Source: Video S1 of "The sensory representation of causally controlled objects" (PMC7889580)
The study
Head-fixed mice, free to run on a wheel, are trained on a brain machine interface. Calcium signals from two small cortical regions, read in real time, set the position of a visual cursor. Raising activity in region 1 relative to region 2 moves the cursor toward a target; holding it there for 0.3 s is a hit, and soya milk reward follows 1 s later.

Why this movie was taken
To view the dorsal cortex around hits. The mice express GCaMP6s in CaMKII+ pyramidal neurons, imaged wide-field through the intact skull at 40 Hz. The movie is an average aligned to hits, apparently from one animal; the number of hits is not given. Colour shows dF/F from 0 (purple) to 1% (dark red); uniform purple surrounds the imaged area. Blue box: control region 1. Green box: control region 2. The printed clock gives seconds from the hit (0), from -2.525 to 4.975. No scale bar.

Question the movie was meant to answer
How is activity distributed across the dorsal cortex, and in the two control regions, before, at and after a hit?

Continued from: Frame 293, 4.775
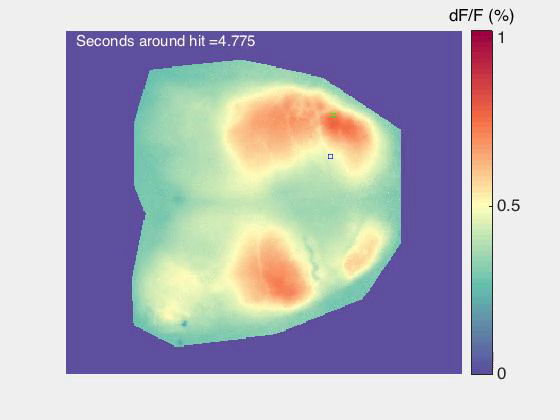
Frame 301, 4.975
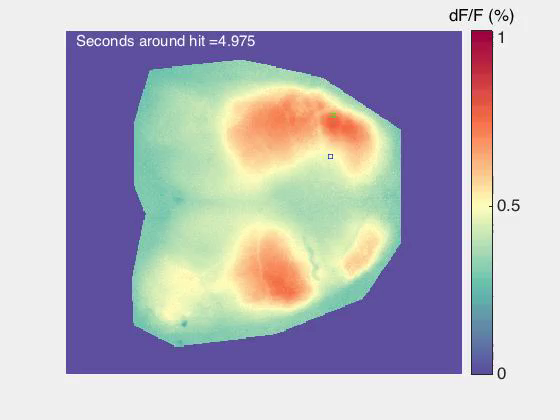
The sensorimotor cortex levels off in a motor-dominated state, as expected if a movement-related drive such as running has become steady rather than still building. Central sensorimotor cortex gains only slightly in both hemispheres, to nearly 0.7%, and its active zones expand only a little. The frontal patch beside region 2 stays near 0.73%. Because GCaMP6s lags, pyramidal firing may have stopped rising somewhat earlier. Visual cortex opposite the controls stays near 0.46%, and medial frontal cortex near 0.37%, so the pre-hit posterior and midline surge has not returned.

Region 1 holds near 0.48% and region 2 near 0.67%, which keeps the raw balance against a hit, as it was 2.5 s before success. Across this average, then, region 1 led region 2 only from about -0.55 to 0.7 s; its lead opened while lateral frontal cortex was quiet and medial and posterior networks rose, and closed as lateral cortex reactivated. Motor-dominated activity brackets that window. Behaviour is not recorded here, so running remains an inference, though the companion session supports it.

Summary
The mouse's dorsal cortex forms a closed loop: pyramidal activity in two frontal regions moves a cursor, and the mouse sees the result. GCaMP6s reports the pooled activity with a lag. Sensorimotor and lateral frontal cortex dominate at -2.525 s, then quieten in both hemispheres until about -0.5 s, probably as a movement or arousal drive fades. Retrosplenial and visual cortex start rising near -1.0 s, and activity extends forward along the midline from about -0.75 s. Region 1 overtakes region 2 at about -0.55 s, and this medial network surges through the hit. The control gap peaks just after the hit, near 0.22%, and is gone by 0.7 s, when sensorimotor cortex is strongly active, still before scheduled milk at 1 s. Posterior cortex then shuts down by 1.15 s. A second motor surge turns up at about 1.3 s and crests near 1.6-1.7 s, taking the front of the midline strips with it but not visual cortex. It declines until about 3.3-3.7 s. Cortex then recovers to a motor-dominated state by 4.975 s, resembling the start. Running and licking are not shown here; a companion session, apparently from the same mouse, supports both.

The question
The movie answers the spatial question clearly for this average, but the causal question only partly. Before the hit, activity shifts from sensorimotor to posterior and midline cortex (-2.525 to -0.6 s). At the hit, visual cortex opposite the controls reaches about 0.75-0.8%, retrosplenial cortex 0.63%, region 1 about 0.41% and region 2 about 0.2% (clock 0). Region 2's fall supplies most of the early shift; region 1's rise adds from about -0.25 s. Afterwards both regions rise, and region 2 leads again from 0.7 s. Aligning to hits selects the control difference, and one average without variability, misses or behaviour cannot separate control, vision, expectation and movement.

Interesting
1. Retrosplenial and visual cortex begin rising near -1.0 s, before medial frontal cortex (about -0.65 s) and region 1 (about -0.25 s). Cursor feedback or expected success may engage a network that includes region 1. The order is clear; direction of influence is not. Replaying the cursor without control, and silencing retrosplenial or visual cortex, would test this.

2. Visual cortex is more active opposite the control regions throughout, by about 14% at -0.6 s and 33% at 0.7 s. Because the ratio changes, a fixed difference in optical access cannot be the whole cause; cursor position or lateralised attention could add to it. Moving the cursor to the other visual field, swapping the control hemisphere and mapping retinotopy would distinguish these.

3. Motor cortex activates before scheduled milk (0.7 s) and surges again after it (1.45 s). In the companion session, running paused around the hit and returned near 0.5 s, and licking began near 1-1.4 s, which suits running for the first surge and drinking for the second. Those times assume a realignment, because running is plotted there about 2.2 s behind cortical activity. In another animal the rise near 1.3 s appears without the earlier surge, as expected if the two have separate causes. Delaying or omitting milk while recording licking, running and pupil size, with haemodynamic correction, would test this.

